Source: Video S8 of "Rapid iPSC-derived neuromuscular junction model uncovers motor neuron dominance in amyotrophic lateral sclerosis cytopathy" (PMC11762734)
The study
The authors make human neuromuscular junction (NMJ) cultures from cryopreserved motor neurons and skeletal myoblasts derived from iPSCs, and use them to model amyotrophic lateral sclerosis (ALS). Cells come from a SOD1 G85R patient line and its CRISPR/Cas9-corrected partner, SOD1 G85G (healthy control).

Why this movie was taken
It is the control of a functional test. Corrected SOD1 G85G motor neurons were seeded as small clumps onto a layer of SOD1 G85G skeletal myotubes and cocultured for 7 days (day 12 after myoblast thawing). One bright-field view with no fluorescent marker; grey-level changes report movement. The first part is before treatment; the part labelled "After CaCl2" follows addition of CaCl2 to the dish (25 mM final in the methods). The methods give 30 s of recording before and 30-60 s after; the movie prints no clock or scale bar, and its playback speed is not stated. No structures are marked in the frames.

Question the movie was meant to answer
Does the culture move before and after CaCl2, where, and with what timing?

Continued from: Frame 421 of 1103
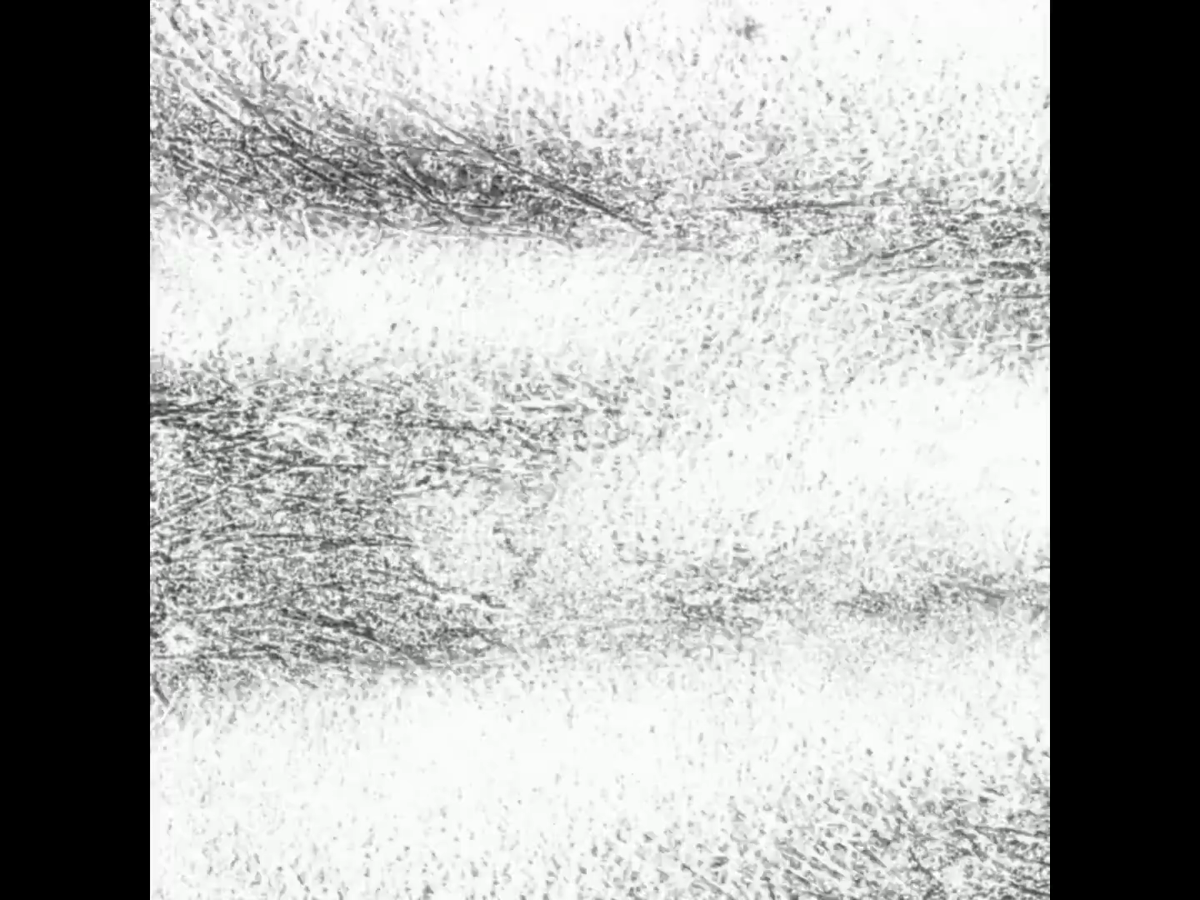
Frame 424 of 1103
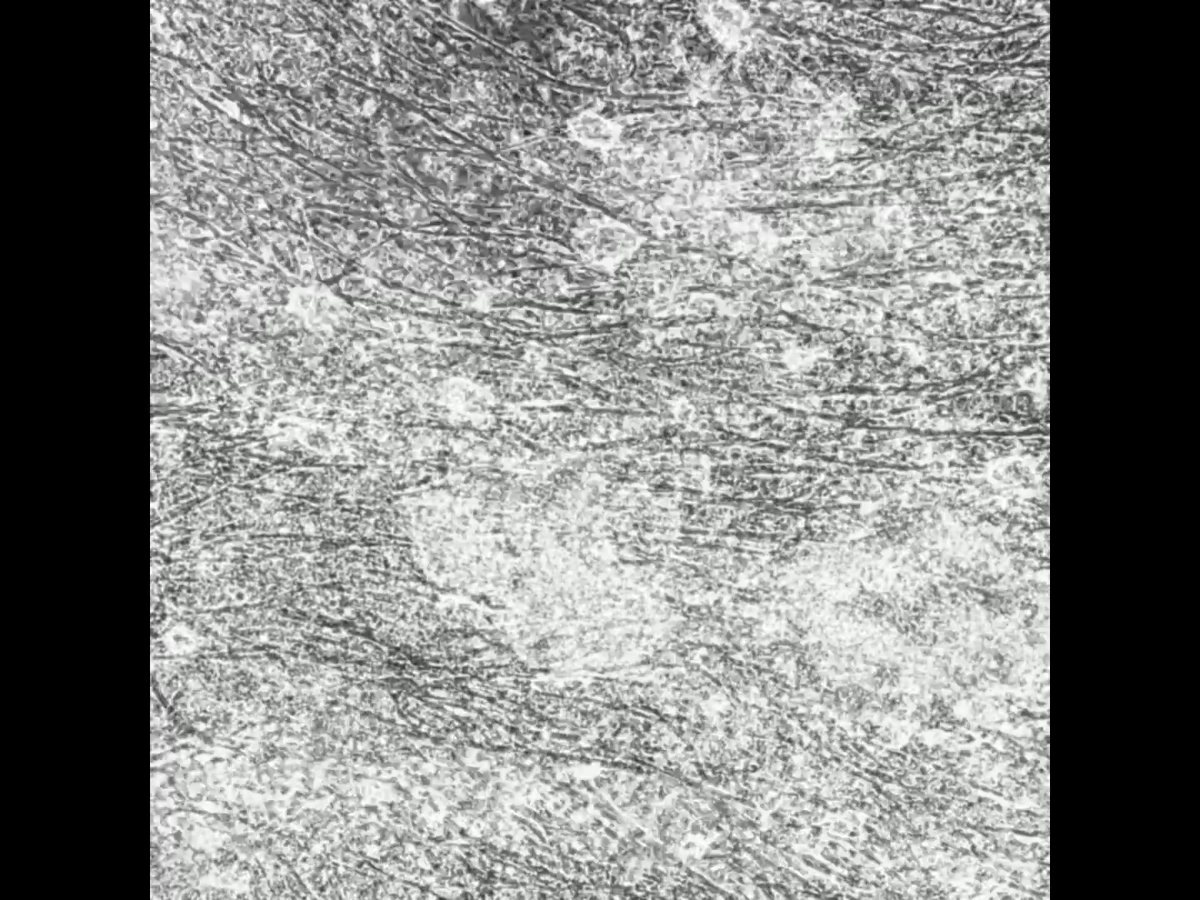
The myotubes come through the strongest disturbance still holding most of their earlier pull. Within three frames the view clears, the oblique bundle and the fibres bordering the large pale patch reappear straight, and no fibre buckles. The two ring-like mounds and the small ring-shaped cell among the lower fibres sit slightly nearer their untreated places than before the glare, so some relaxation may have begun. The step is small and much the same across the layer, however, so leftover ripple or a slight focus change could produce it. The branched process beside another mound reappears intact, so the cells stayed attached.

A held pull does not identify its driver. Skeletal muscle contracts mainly on calcium released from its own stores when the membrane depolarises, so extra calcium outside need not shorten a myotube directly. A synaptic response would need motor neurons to fire, or terminals to release enough acetylcholine to bring fibres to threshold, and neither can be seen here. No label yet confirms the addition.

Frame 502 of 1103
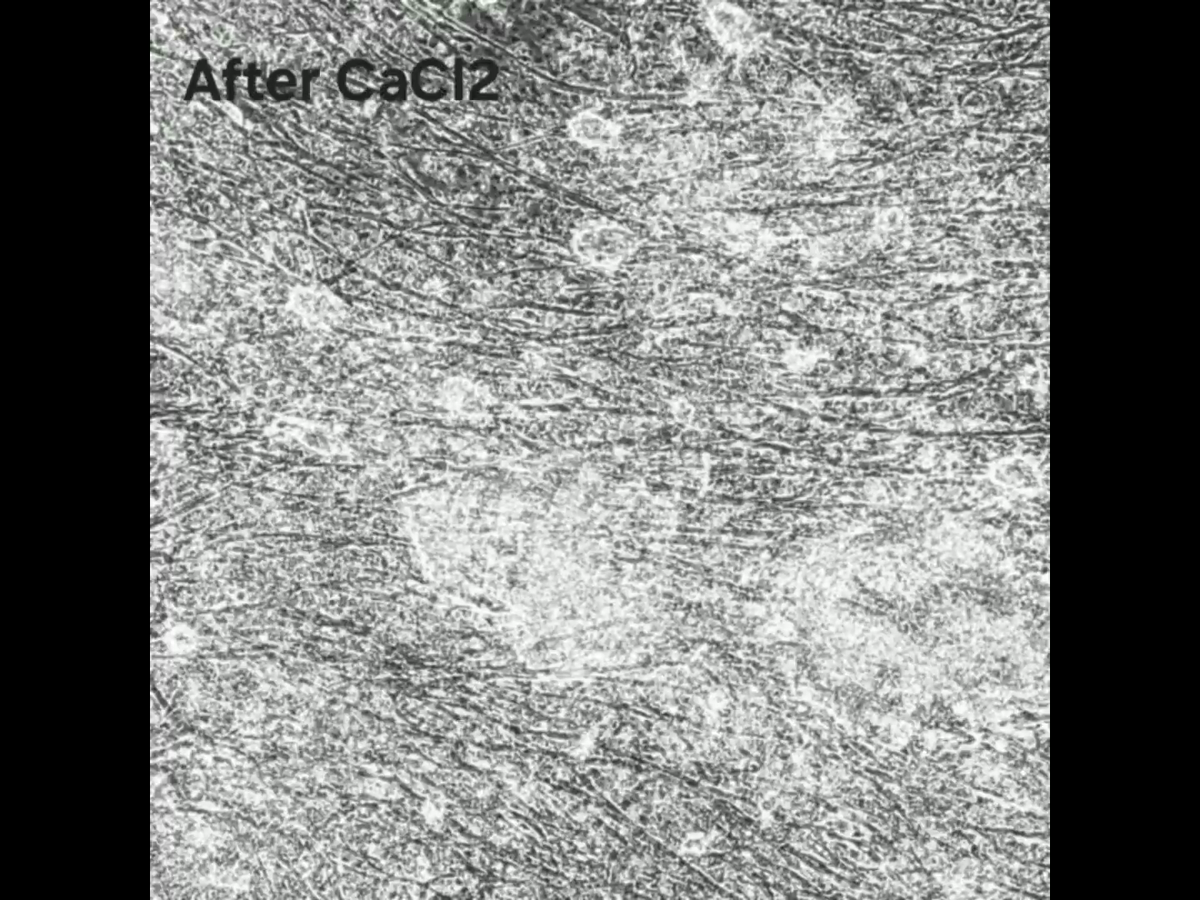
The muscle layer slowly relaxes as the "After CaCl2" label appears, at about frame 491. Several weaker glares and one strong one cross it up to about 453. The upper half then joins the slackening already under way around the pale patch, and both ring-like mounds and the lower small ring-shaped cell creep smoothly back toward their untreated places. By the end roughly half of the peak displacement remains. A gradual return in many regions fits muscle and stretched tissue letting go of tension, and makes a simple stage or lasting focus shift less likely.

One small bright body among the lower fibres changes shape and jumps during the glares, then creeps independently of its neighbours, so it is more likely a loosely attached cell or debris pushed by flow than part of the muscle.

The label marks the treated part, but calcium's level at the synapses is unknown. Relaxation while calcium is probably rising argues against calcium outside simply forcing a permanent contracture. The first pull may have spent itself, or high calcium may now be raising the neurons' spike threshold. No twitching is seen between the glares.

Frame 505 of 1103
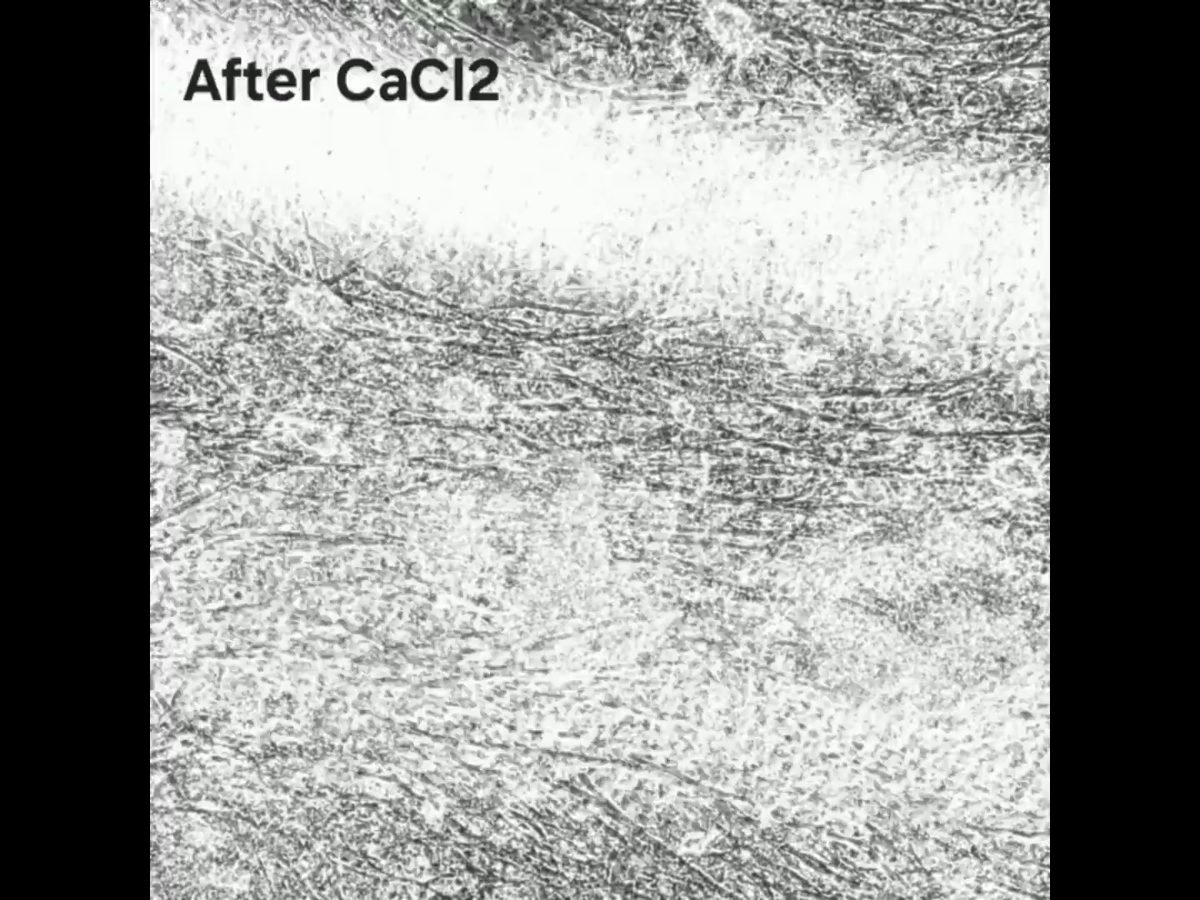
The myotubes show no new pull wherever they can be followed, so this new disturbance brings no visible contraction. The glare covers the upper layer within one frame and then barely moves. The mound with the branched process stays anchored at its edge, the round mound below it holds still, and the transverse bundles and lowest oblique fibres neither shorten nor buckle. A contraction should drag these attached cells along the fibre axis and leave them displaced, whereas light bent by a disturbed medium surface shifts their image only while it passes.

The two ring-like mounds beneath or beside the glare are now partly or wholly hidden, so neither can be judged.

Liquid may still be going in or mixing. Calcium at the motor terminals is probably still changing, and three frames without a pull say little about release or muscle threshold.

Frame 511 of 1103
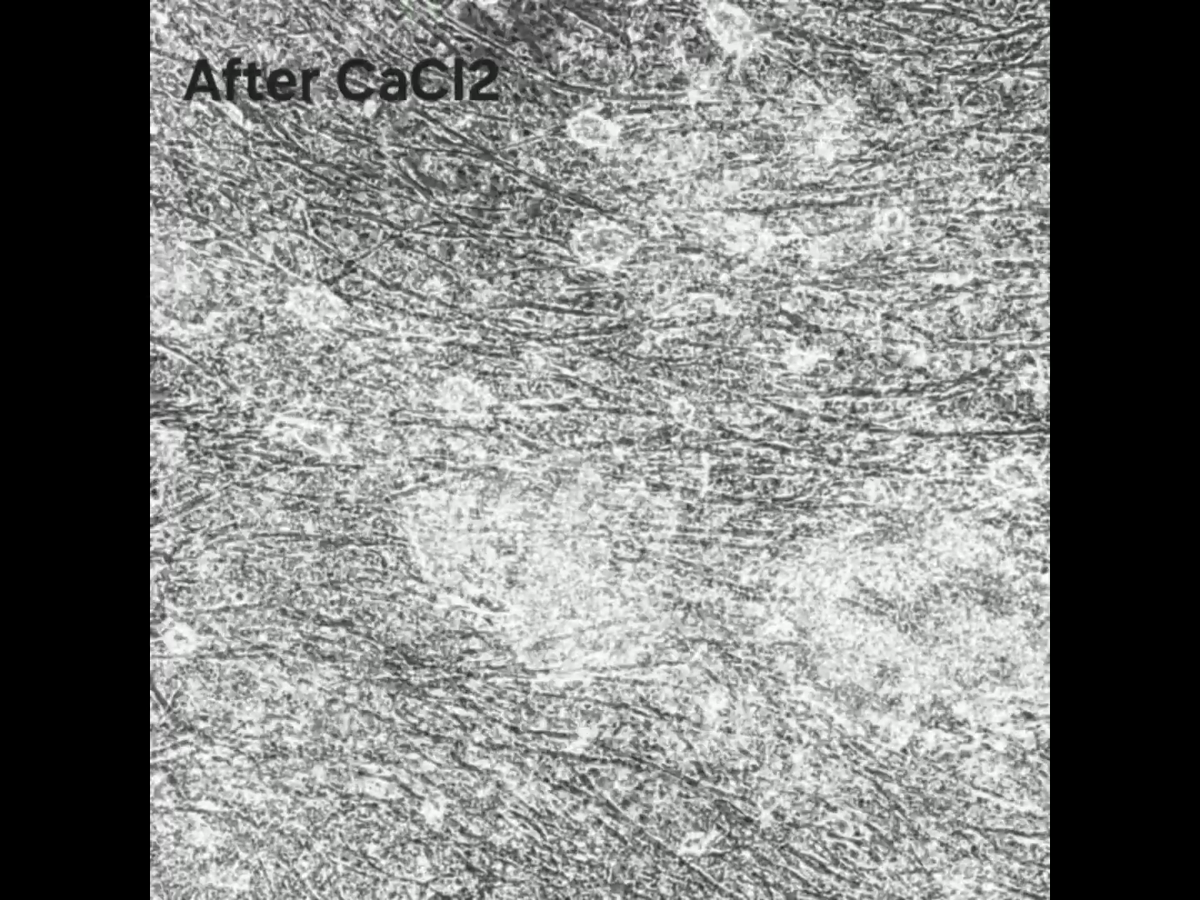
The myotubes emerge from the glare close to the length they had before it, so nothing visible shows that they contracted beneath it. Within about three frames the oblique bundle reappears straight, both ring-like mounds are back in view, and the branched process still meets its mound at the same angles. The mounds lie very slightly nearer their untreated places, so the slow relaxation goes on. A new held contraction should have moved them the other way; a twitch that relaxed under the glare remains possible.

The intact process also suggests that the cells remain well anchored through the fluid disturbance.

If calcium has reached the synapses, its effects may oppose each other: more acetylcholine released per impulse, but a higher spike threshold and, as known from other preparations, less current through each nicotinic receptor. This short calm view cannot tell which dominates.

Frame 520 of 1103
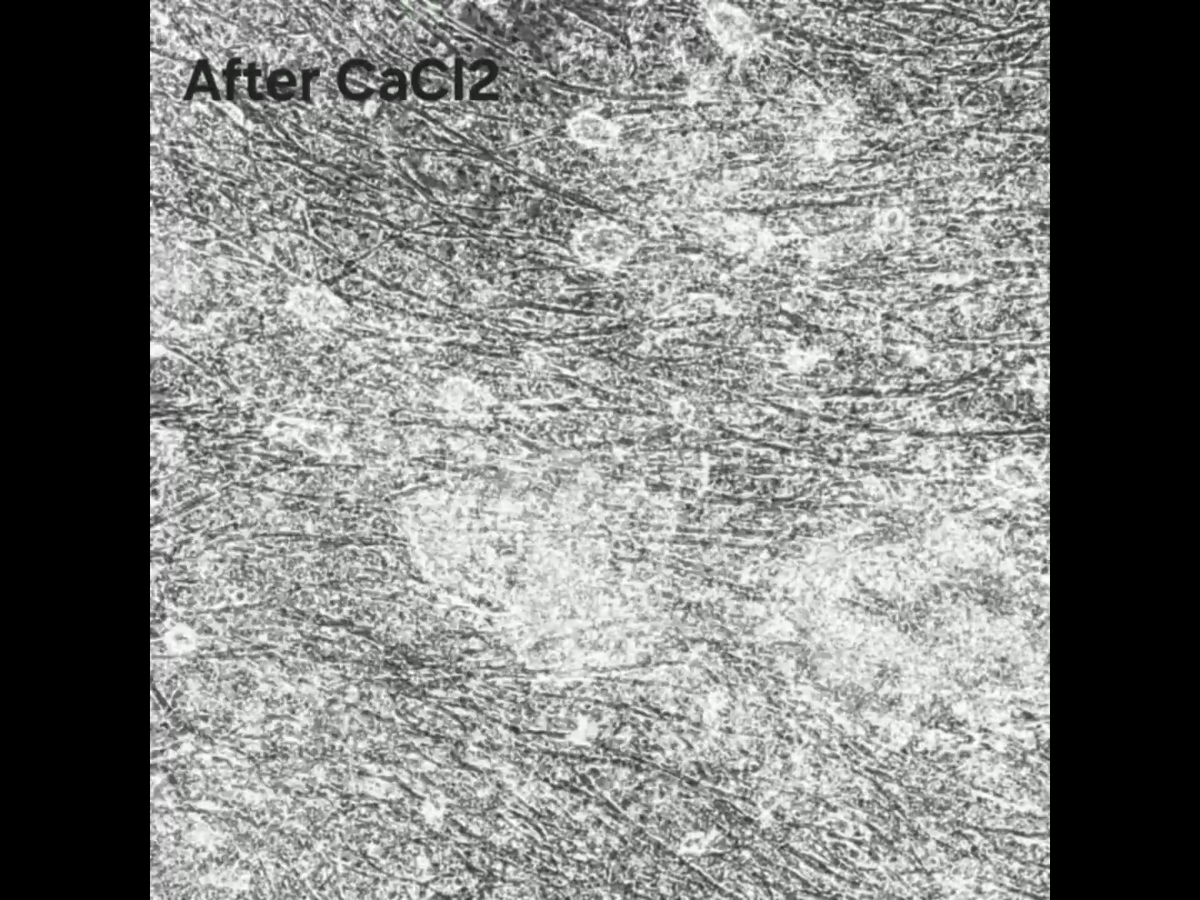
The myotubes show no new pull through another brief disturbance, which this time falls on the lower fibres and the large pale patch instead of the upper layer. The glare comes and goes within about four frames. Afterwards, the dark fibres beside the pale patch, the patch's edge and the small ring-shaped cell near the margin are back in the same places. The upper mounds and the branched process, clear throughout, do not jump either, so no contraction beneath the glare pulled on them. A small, local twitch that relaxed under it could still be missed.

The loose body among the lower fibres shifts only slightly, which suggests that this disturbance pushed less hard on the cells. Liquid is probably still moving above the layer and bringing calcium to different regions at different times. The quiet upper muscle shows only that whatever calcium has arrived there has not yet triggered a new contraction, not that its synapses cannot transmit.

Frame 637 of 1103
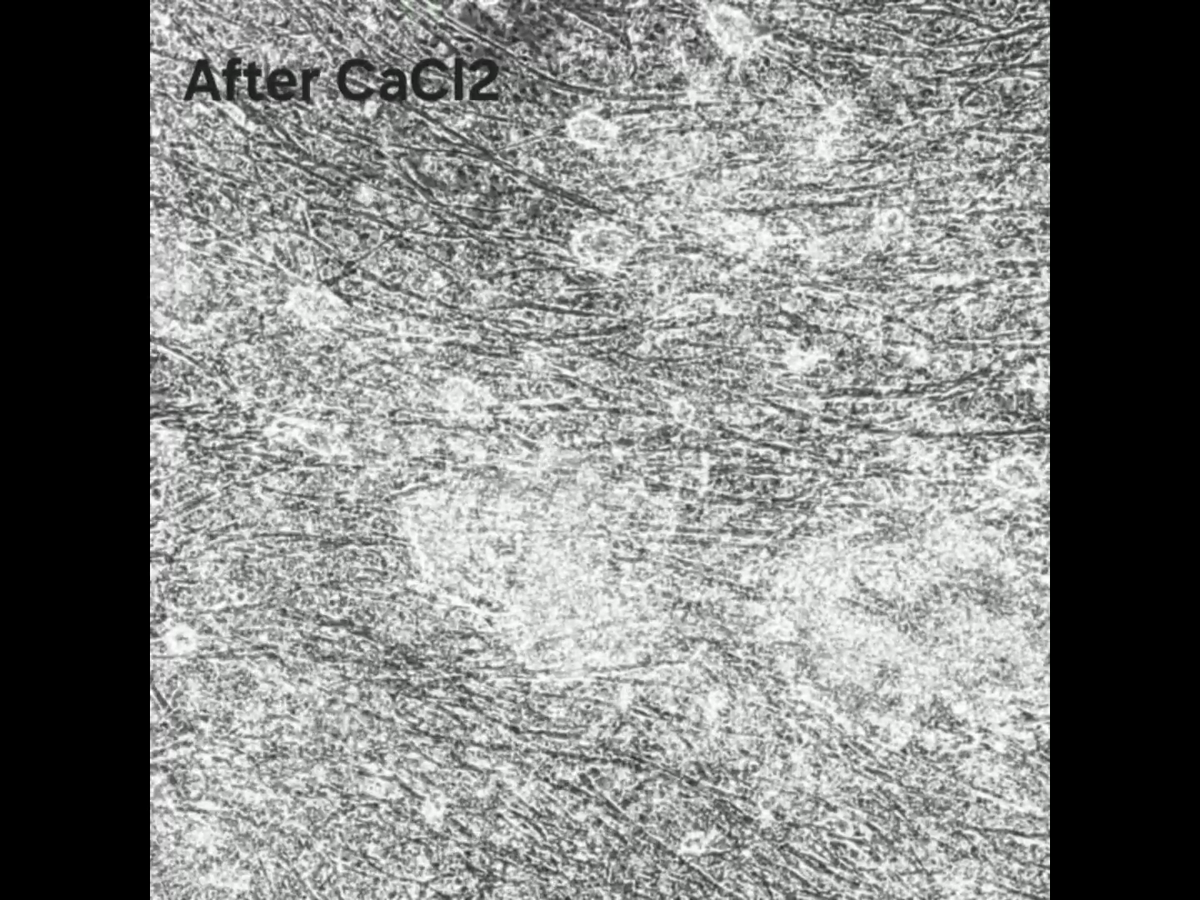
The muscle layer goes on relaxing, more and more slowly, through the longest calm view since the CaCl2 label appeared. The ring-like mounds, the upper fibres and those at the far margin drift smoothly back toward their untreated places, but about a third of the earlier peak displacement still remains. Between them no region pulls or twitches, even from one second frame to the next. The remainder may be weak residual tension or tissue that has simply settled in a new place.

The fluid above is probably still moving. A small loose body, probably a detached cell or debris, passes the mound with the branched process and moves on over the oblique fibres, without bending that process. The body among the lower fibres creeps more slowly in much the same direction. Two separate bodies drifting alike over tissue that moves differently point to a shared current, not to muscle pulling. That current should help mix calcium, though the thin fluid layer against the cells still exchanges partly by diffusion.

If calcium has reached the terminals, infrequent motor neuron firing, a raised firing threshold, ineffective synapses or immature muscle could each explain the present lack of contractions.

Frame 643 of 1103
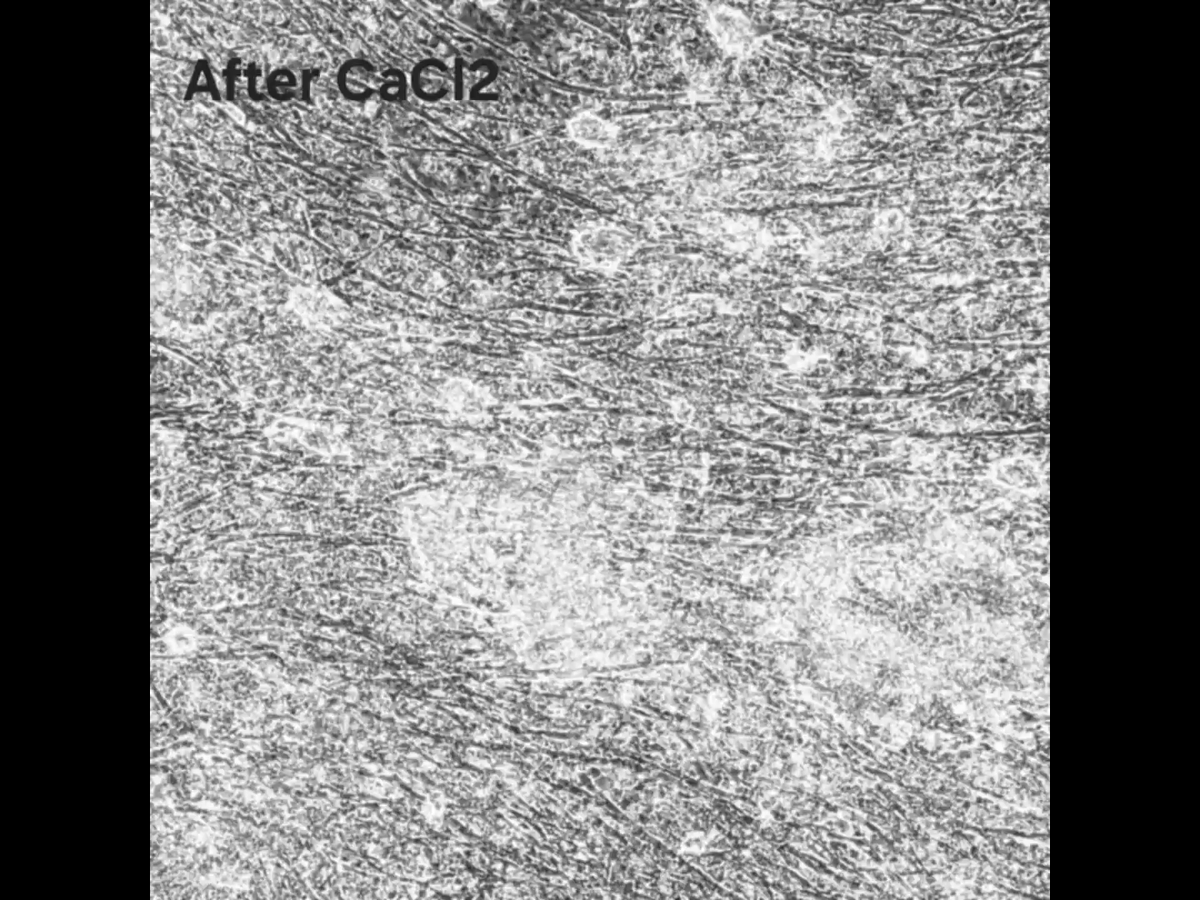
The myotubes do not visibly shorten in this short interval, and the only clear movement is in the fluid above them. The loose body, probably a detached cell or debris, keeps drifting over the oblique fibres, moving away from the mound with the branched process in small, same-direction steps. It also grows less sharp, so it may be leaving the focal plane, though a mild brightening that softens contrast over parts of the layer could contribute. The fibres beneath it, the branched process and the nearby ring-like mound hold their places.

One-way drift without recoil supports a persisting current; a twitching fibre would pull attached cells along its axis and then release them. The current may still be bringing calcium to the cells, but this stillness says nothing new about whether motor neurons are firing or their terminals releasing acetylcholine.

